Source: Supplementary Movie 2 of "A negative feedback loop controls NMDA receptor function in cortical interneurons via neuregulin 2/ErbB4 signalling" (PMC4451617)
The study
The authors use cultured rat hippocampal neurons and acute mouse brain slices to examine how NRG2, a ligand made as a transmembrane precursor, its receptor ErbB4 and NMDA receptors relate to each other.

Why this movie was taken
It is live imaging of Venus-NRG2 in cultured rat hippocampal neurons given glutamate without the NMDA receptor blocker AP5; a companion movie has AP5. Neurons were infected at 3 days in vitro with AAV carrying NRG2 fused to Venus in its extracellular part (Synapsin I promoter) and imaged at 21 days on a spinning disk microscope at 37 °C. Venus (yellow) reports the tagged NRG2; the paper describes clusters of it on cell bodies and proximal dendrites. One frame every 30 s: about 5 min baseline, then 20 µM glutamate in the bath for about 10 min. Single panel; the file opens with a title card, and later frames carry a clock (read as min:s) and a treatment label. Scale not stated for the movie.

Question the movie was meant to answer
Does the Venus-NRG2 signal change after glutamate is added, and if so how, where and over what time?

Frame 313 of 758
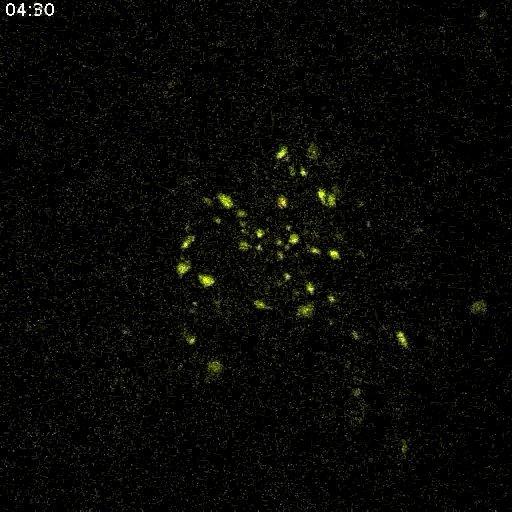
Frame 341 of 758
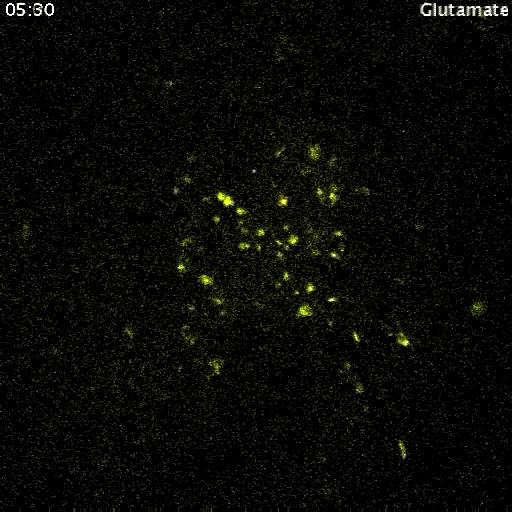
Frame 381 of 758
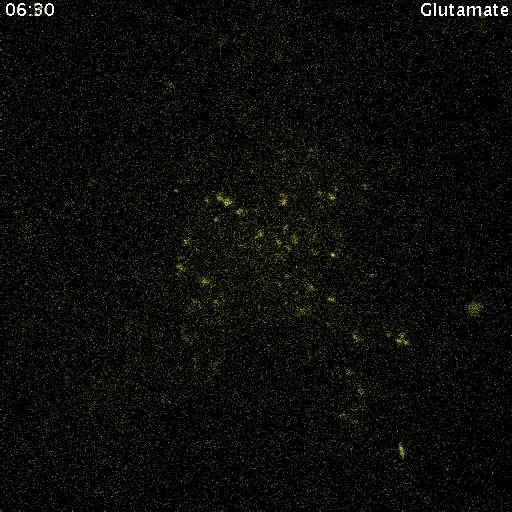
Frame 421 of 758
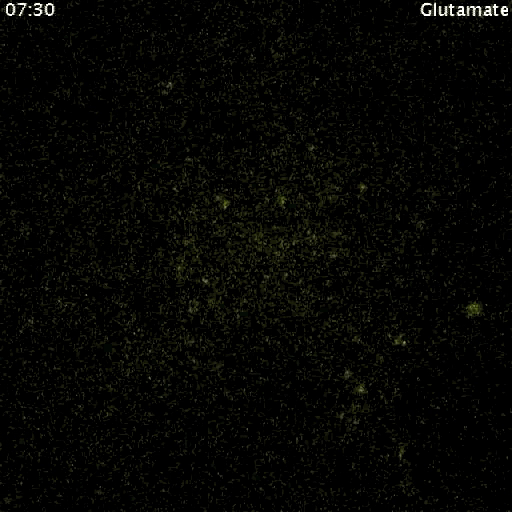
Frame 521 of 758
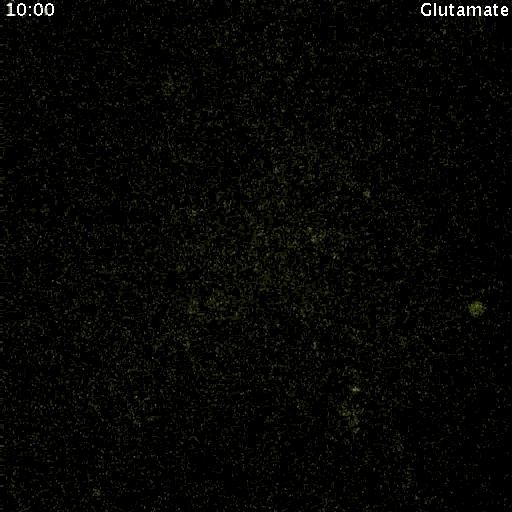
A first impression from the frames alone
Signal between clusters rises as clusters empty, then falls: a possible two-step removal. Seen: as clusters dim in place (363 to 421), the haze between them becomes more obvious, then weakens by 469 to 521 with no cluster rebuilt. Earlier notes put the rise at about half over late baseline. Inference: NRG2 first loses its anchor and spreads in the membrane, then loses its tagged part. Established: other work links NMDA receptor activity to release of proNRG2 from VAP and to ADAM10 cleavage. The study's frame is loss of clusters, so a visible intermediate would be informative. Defocus at addition and noise that varies with compression both weaken it.

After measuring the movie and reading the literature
Glow between protein clusters briefly rises, then fades
In the one neuron filmed with glutamate alone, the weak glow between its bright NRG2 clusters rose by about a third for two minutes while the clusters faded, then fell back; this fits protein that spreads out before it is lost, but the view of the cell also shifted as glutamate was added, so the cause is not settled.

The cause of this change is untested: the movie is single planes of one neuron, with no shedding block and no second glutamate cell. What follows is one cell against one AP5 cell.

In this neuron pro-NRG2 sits in bright clusters over the soma, and glutamate empties them: mean cluster signal falls from 51 to 24 between 05:00 and 07:00 and to about 14 later. The question was whether weak signal between clusters is a passing stage of that loss.

It does change. Signal above off-cell background was 5.8±0.4 in late baseline, 7.5 to 7.9 in the four images from 05:30 to 07:00, and about 6 from 07:30. The rise, about 35%, appears in 4 of 4 soma quadrants and 4 of 4 masks, and is confined to the cell, strongest at the soma centre. A slow upward baseline drift explains part of it, not all. The fall comes at 07:30, earlier than the first reader said; later haze is at baseline level and merely easier to see. The AP5 cell shows no rise at addition, and heavier clipping there would not wholly hide one.

Spreading followed by loss of the tagged part remains the best single explanation, at about 42%, and fits from 06:00, when 21 of 29 clusters are down. It fits the first image badly. At 05:30 haze is already near its full height, yet only 10 of 29 clusters have lost over 20%, 6 have brightened, and haze rises as much around stable clusters as around fading ones. In that image the view shifts: soma correlation falls from 0.94 to 0.79, 19 new puncta appear against 1 to 6 in baseline, and outer clusters dim while inner ones do not. A focal or shape change is therefore nearly as likely, at about 38%, though it does not by itself explain the fall at 07:30. Venus also cannot tell uncleaved protein from shed ectodomain held at the surface.

The idea is not new. The source paper puts release from clusters first and shedding second, and Fig. 4 shows shedding at 20 min, partly blocked by GM6001. PMC9917868, the nearest paper opened, shows NMDA receptors separating NRG2 from VAP and diffuse NRG2 when anchoring is lost. Kv2.1 at the same sites spreads laterally (PMC6380216). Only the transient itself was not found; Fig. 3 shows -3 and +6 min, and the 2019 paper likeliest to show it could not be opened.

The deciding test is summed signal in z-stacks of many cells, with shedding blocked or NRG2 cleavage-resistant: the haze should then stay high.

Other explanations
1. Focal-plane or cell-shape change at addition (about 38%, possibly mixed with real release). FOR: at 05:30 soma correlation drops from 0.94 to 0.79; 19 new puncta appear, against 1-6 by the same test in baseline images; outer clusters dim (8 of 14 by over 20%, median 0.75) while inner ones do not (2 of 15, median 1.05); two off-soma marks are at or near their brightest (86, 56); haze rise ignores local cluster fate. AGAINST: clusters still sharp at 05:30 and the right-hand mark keeps its width (3.6-3.9 px); drift under 2 px; the AP5 cell shifts at addition without haze, but its shift is smaller (0.946); a lasting shift does not by itself explain the fall at 07:30.
2. Glutamate-evoked swelling or flavoprotein autofluorescence, both blockable by AP5 (about 11%). FOR: gain greatest at soma centre and unrelated to cluster fate. AGAINST: size and quick reversal. No unlabelled cell to test.
3. Shed ectodomain held briefly on surface heparan sulphate, as drawn in Fig. 8 (about 7%). Venus marks both forms.
4. Noise, compression, display scaling (about 2%): four points in a row near 4 SD, cell-confined, all quadrants.
5. Cluster halo: rejected; halo should shrink as clusters dim.

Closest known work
Nearest opened: PMC9917868. NMDA receptors dephosphorylate proNRG2 and separate it from VAP (VAP signal 0.31 of control in cleavage-resistant NRG2; blocked by AP5); deleting C/D boxes gives dim, widely spread surface NRG2. Same mechanism; the passages read are biochemistry and fixed cells. What is left as new: only a live, two-minute rise and fall of between-cluster signal in one cell, cause open.
PMC6380216 (opened): glutamate declusters Kv2.1 by lateral movement to a uniform state, total surface channel unchanged. Same sites and trigger; other protein, no cleavage.
Vullhorst & Buonanno 2019, Mol Neurobiol: not found in PMC, not opened; known only as cited in PMC9917868. It may already show a diffuse intermediate.
PMC7118043, PMC5370147, PMC4929465: search openings only; NRG2 proteases, glutamate-dependent NRG1 shedding, NRG1 cleavage sensor.

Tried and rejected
First cluster threshold left 113 haze pixels and gave meaningless traces; replaced by a local-contrast mask. A clipped-Gaussian estimate of unclipped haze was too noisy. Raw radial gains held a false field-wide offset from the high-background 06:30 image; left out in a check. Lateral drift: under 2 px over the transient. Local-release test, haze by fate of the nearest cluster: came out against release at 05:30. A sustained late return of haze is not supported.

